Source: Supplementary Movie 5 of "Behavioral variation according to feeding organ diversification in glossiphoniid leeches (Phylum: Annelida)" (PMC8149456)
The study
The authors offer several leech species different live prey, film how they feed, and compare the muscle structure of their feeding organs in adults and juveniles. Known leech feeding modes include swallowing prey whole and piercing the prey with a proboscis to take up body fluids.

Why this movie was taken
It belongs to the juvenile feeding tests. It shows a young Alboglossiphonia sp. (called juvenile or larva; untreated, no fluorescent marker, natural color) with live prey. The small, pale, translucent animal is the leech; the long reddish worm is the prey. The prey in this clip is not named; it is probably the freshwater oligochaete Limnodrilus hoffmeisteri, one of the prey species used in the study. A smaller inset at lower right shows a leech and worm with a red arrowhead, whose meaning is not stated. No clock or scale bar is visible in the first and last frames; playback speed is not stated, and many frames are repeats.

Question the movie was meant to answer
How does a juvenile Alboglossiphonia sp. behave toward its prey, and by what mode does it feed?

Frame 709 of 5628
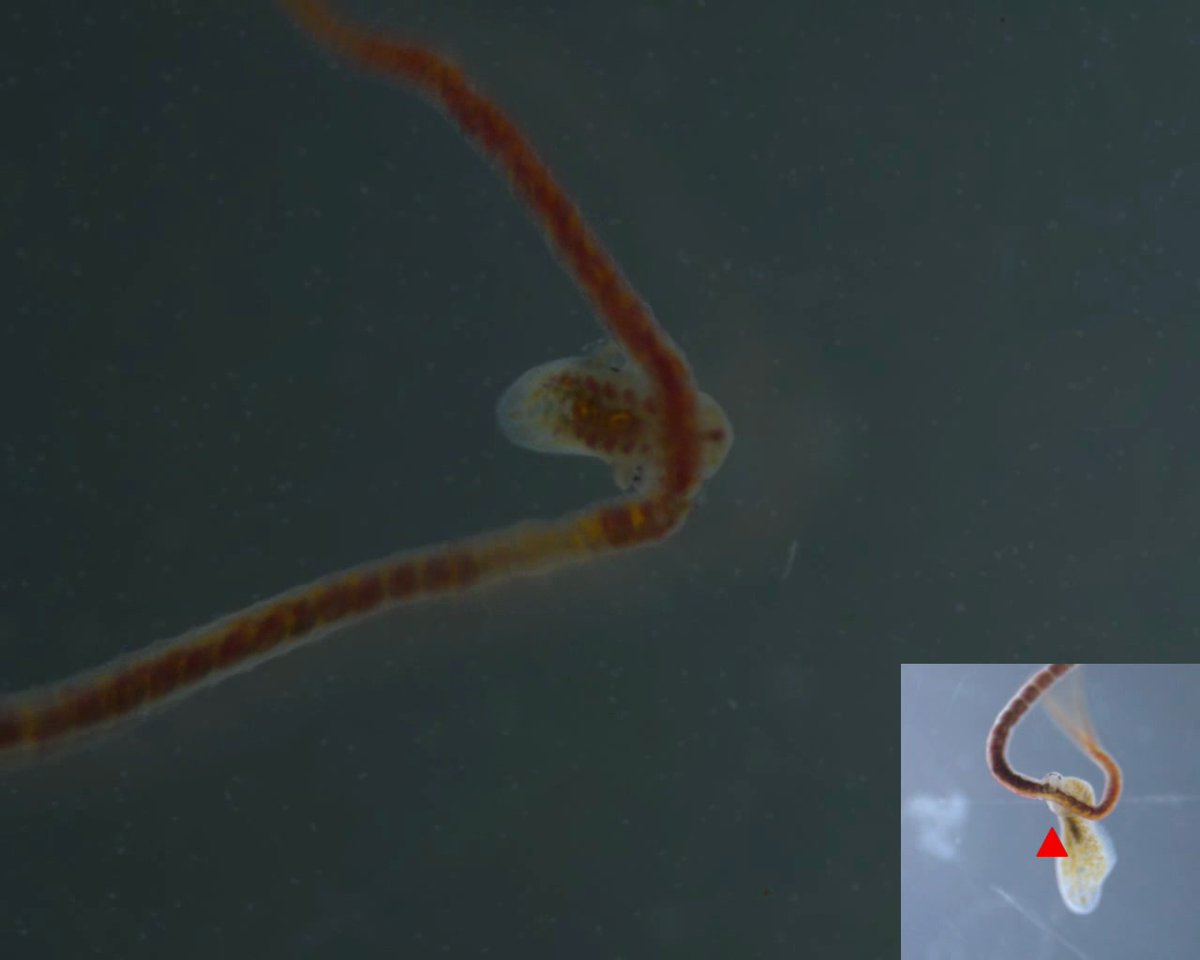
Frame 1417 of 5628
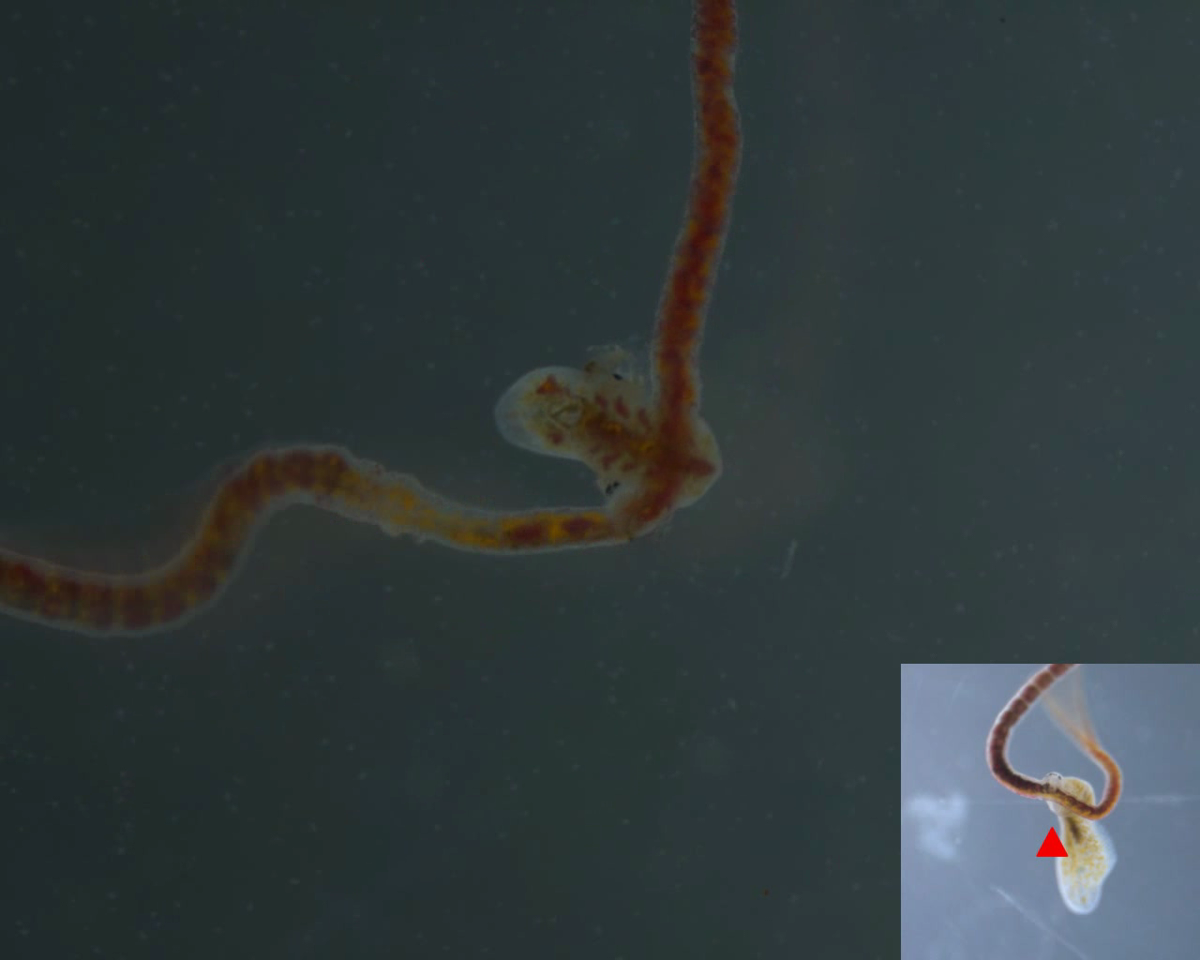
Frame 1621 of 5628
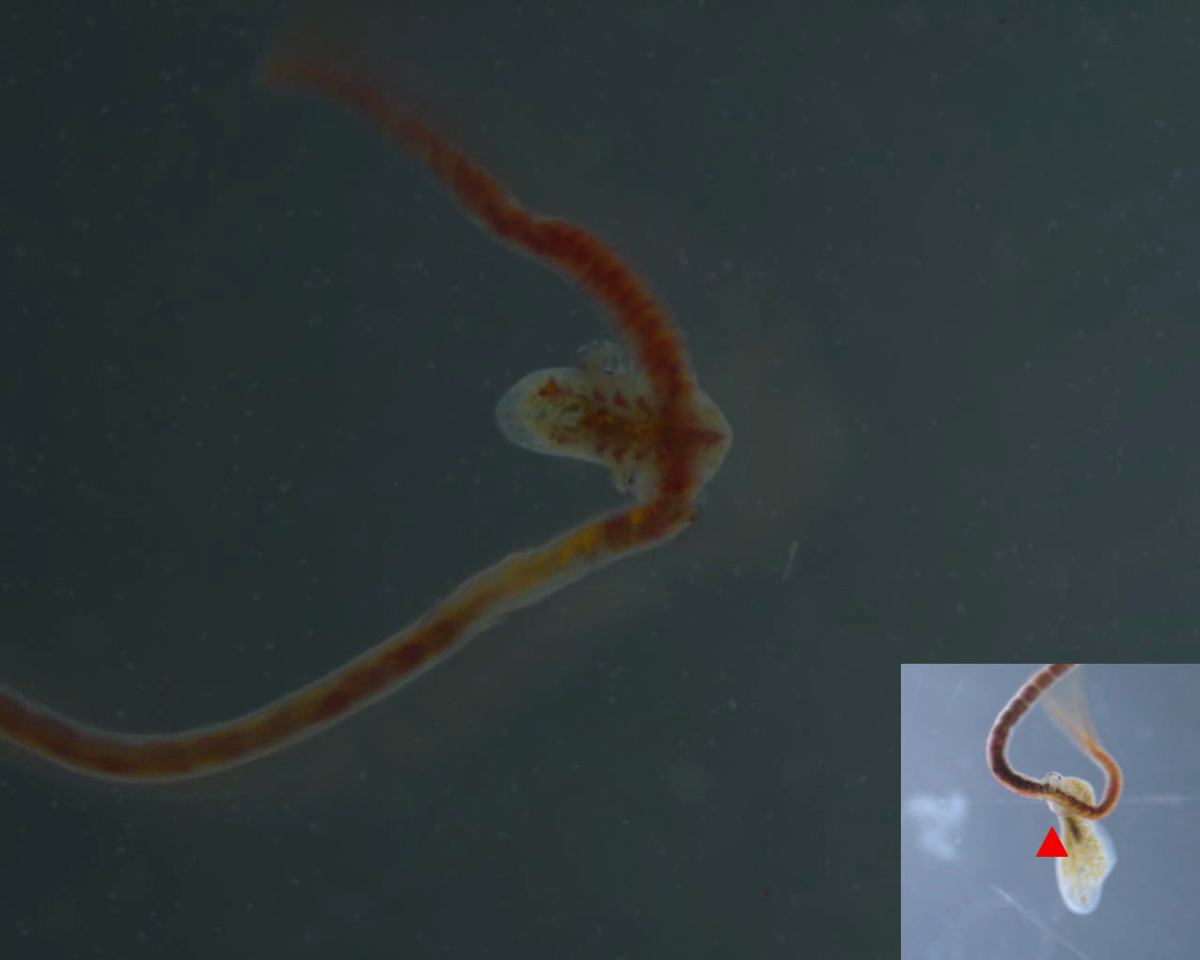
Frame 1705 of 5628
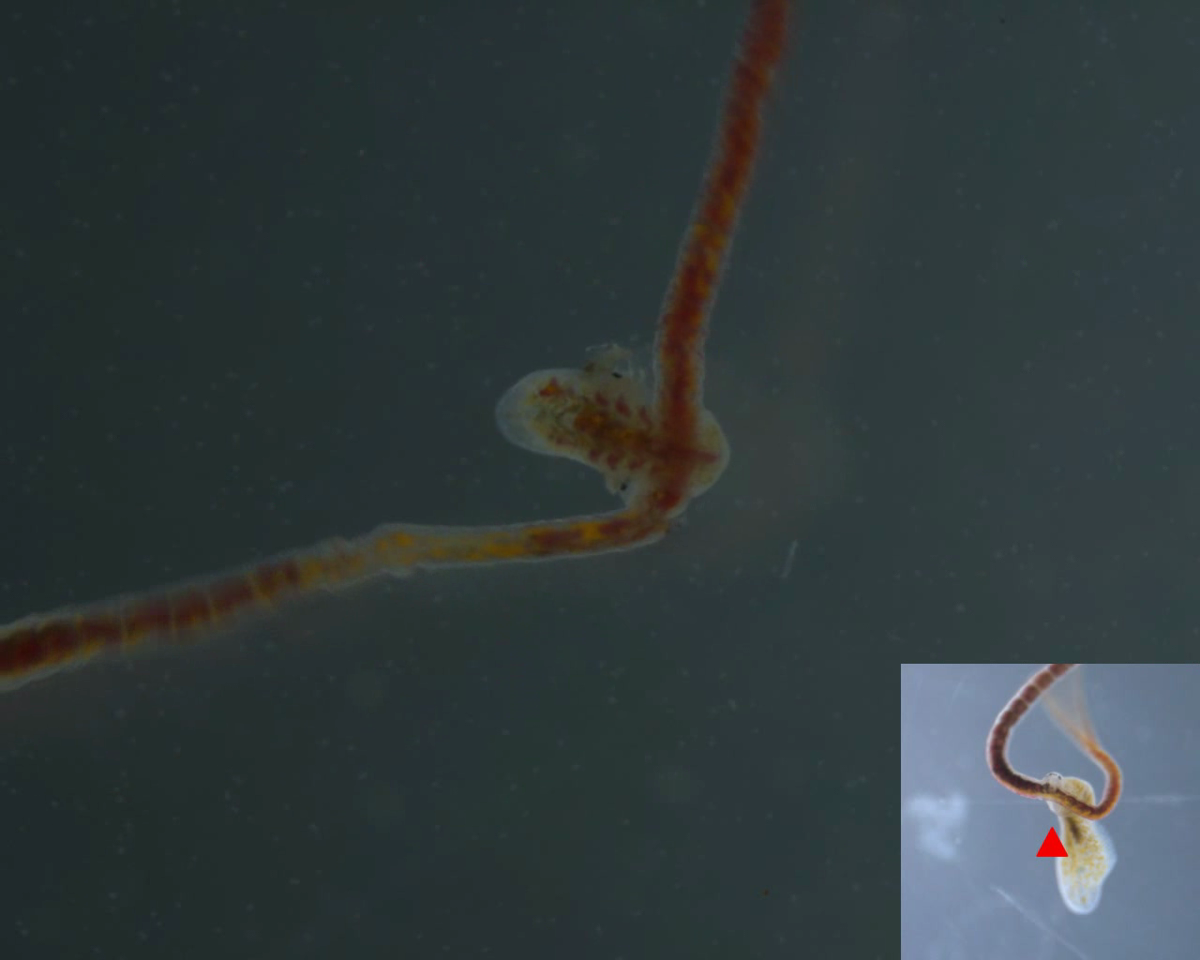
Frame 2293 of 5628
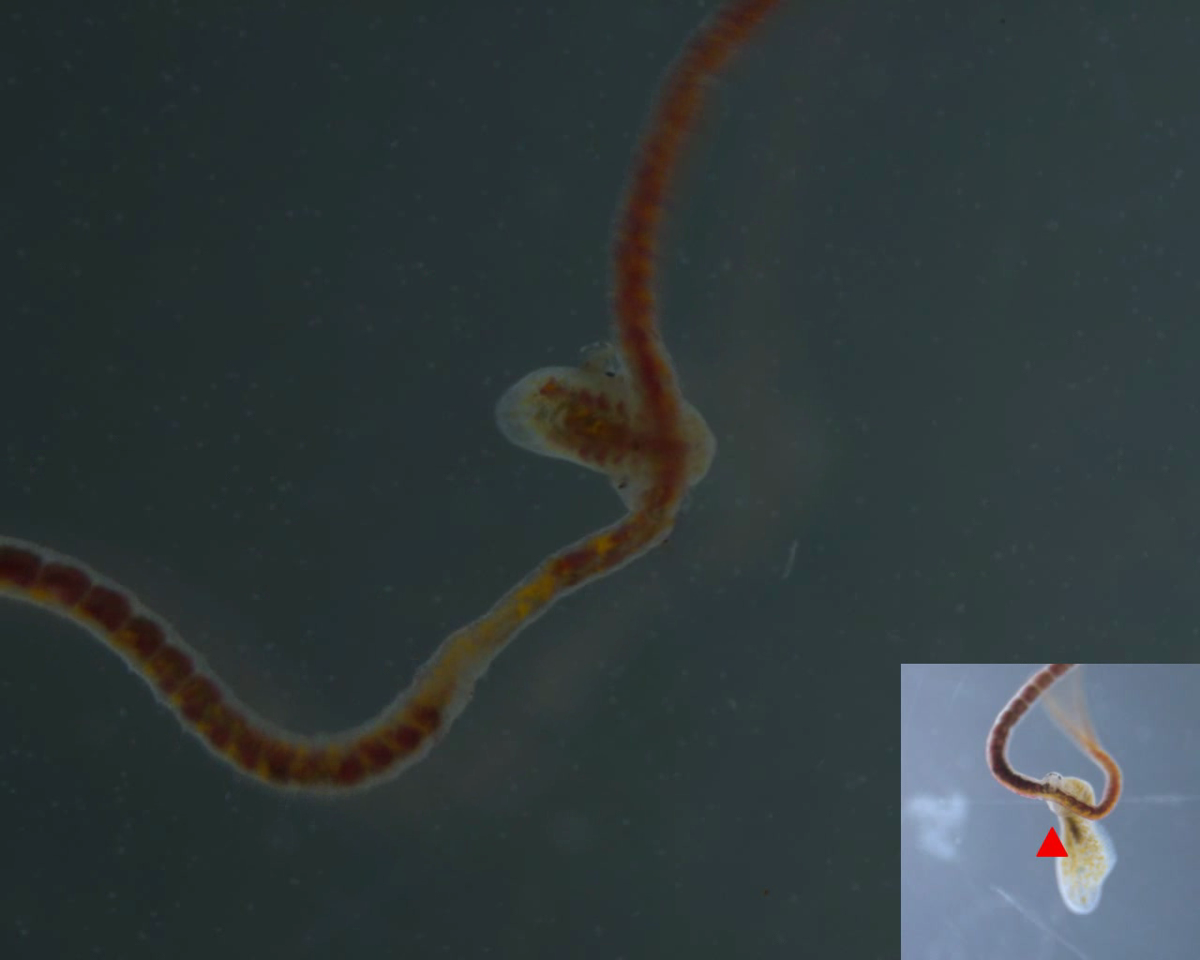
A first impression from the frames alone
A pigmented midline column appears, strengthens, fades, returns weakly and is lost: front gut or the proboscis itself?. The frames show a thin pigmented rod in line with the crop appearing by about 709, strong through about 960-1705, fading around 1950-2050, weakly back near 2700-2800 and then scarcely seen. The notes read it as front gut holding worm blood. An alternative (inference) is that it is the proboscis or its lumen, coloured by ingested fluid, and that its coming and going records protraction and retraction or bouts of suction. Glossiphoniids are known to keep the proboscis in the midline ahead of the crop. The inset's unexplained arrowhead sits beside a similar midline streak just behind the grip. If the rod is the feeding organ, this is the closest the clip comes to showing how the juvenile feeds.

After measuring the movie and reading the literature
Worm food filling a young leech's gullet
In one young leech holding a worm, a line in the front of its body turns from brown to red to orange and then clears, so it is best read as swallowed worm material in the food channel, although a steady flow towards the stomach could not be shown.

A steady flow of food towards the stomach could not be shown. Across the movie, colour patterns along the line shift inward in 156 steps and outward in 148. What remains is narrower.

A young Alboglossiphonia lies folded round a live worm. Its crop, with paired red side pouches, runs toward the worm; the front body bulges beyond it before folding back to the eyes. The first reader saw a coloured rod in the bulge and asked whether it is front gut or the proboscis.

The rod is real. Its contrast is about 13-16 grey levels in frames 601-1800, about 3 before 540 and 1.3-3.2 in the bins after 3000. It is weakly related to sharpness and not to exposed bulge depth. It begins earlier than stated, as a brown thread in the opening frames.

The deciding fact is colour. In the same midline place it is brown at 551-591, red through 901-1700, orange at 2841-2911 (blue absorbance 0.55, green 0.20), and gone by 2931. A sliding organ or fixed pigment would not be expected to do that; a channel with changing contents would. The filled column reaches within 10 px of the fold, withdraws to 23, returns to 9.5 and withdraws again: two filling episodes in one animal.

Movement is weaker evidence. One of three lumps, a dark one, moves inward 26 px along x in frames 471-601 while the crop as a whole drifts at most 2; but nearby lower pouches shift 5-10 px or more, so bending explains part. An orange fragment inside the crop also moves inward. The orange in the rod has no unbroken track: it vanishes from the outer end at a posture change, and the deeper zone was already orange. In a later stretch without a rod, the crop's orange band moves out and then in by up to 25 px.

So the rod is most likely front-gut lumen holding worm material. Oesophagus or proboscis base cannot be told apart: Fig. 5B places a juvenile proboscis with a lumen in the front body. Identity of the red and orange material is inferred from colour alone, and pumping is untested.

The nearest paper opened is the source itself, which shows worm-fed juveniles with filled crops and calls them fluid-sucking, without describing filling of the front gut. The other four movies are dish views. Searches found no matching report. Food in a gullet is ordinary; the open point is whether tissue as well as fluid is taken, which this clip suggests once and does not prove.

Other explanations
1. The proboscis itself sliding out and in: 0.1. For: tip depth changes 10-23-9.5-24 px; Fig. 5B places the proboscis in the front part of the juvenile. Against: colour changes from brown to red to orange are not expected of a moving solid organ. The proboscis CANAL holding food is inside the best explanation. 
2. Body roll, focus or hiding by the worm as the whole cause: 0.05. For: onset near 540-640 and losses near 1900 and 2931 coincide with posture changes, and bending moves contents in the no-rod control. Against: weak link to sharpness, none to exposed depth; colour change. It probably modulates what is seen. 
3. Leech's own pigment: <0.02; absent in most of the later movie. 
4. To-and-fro movement or backflow from a full crop: 0.3 as a contributor, compatible with the lumen reading. For: outward steps dominate 901-1301 (18 v 3), and the red tip creeps outward 23 to 16.5 px before 2811. Against: orange then appears at the outer end after red, as if newly arrived.

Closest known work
Nearest: PMC8149456 (source, opened): same species, stage and probable prey; shows the crop filled after feeding and a proboscis with a lumen. What is left: the live filling, colour sequence and clearing of the front-gut line. 
PMC8889196 (opened, passages): Helobdella proboscis, lumen and oesophagus in development; states that a proboscis is a tube for body fluid and cellular constituents; no live filling. 
PMC5745604 (opened, passages): A. lata development; some glossiphoniids eat hemolymph of oligochaetes and snails; no live filling. 
PMC12676574 (not opened, abstract): Helobdella prefers hemolymph. Four searches gave no matching report; only open titles and abstracts were searched. That predatory glossiphoniids take soft tissue with fluid is background knowledge, not checked.

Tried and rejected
My first report claimed that lumps travel along the rod to the crop; the whole-movie direction test, the fixed-axis repeat and the no-rod control do not support this as a general claim, and it is withdrawn except for one dark lump. Outline contrast was replaced by best-fit line and smoothed axis (invalid before ~470). Template tracking of lumps failed. Later orange streaks, 3500-5600, lie beside or under the worm: not claimed. Pumping and density waves: not testable with every 10th frame and no clock. Proboscis v oesophagus: no landmark.

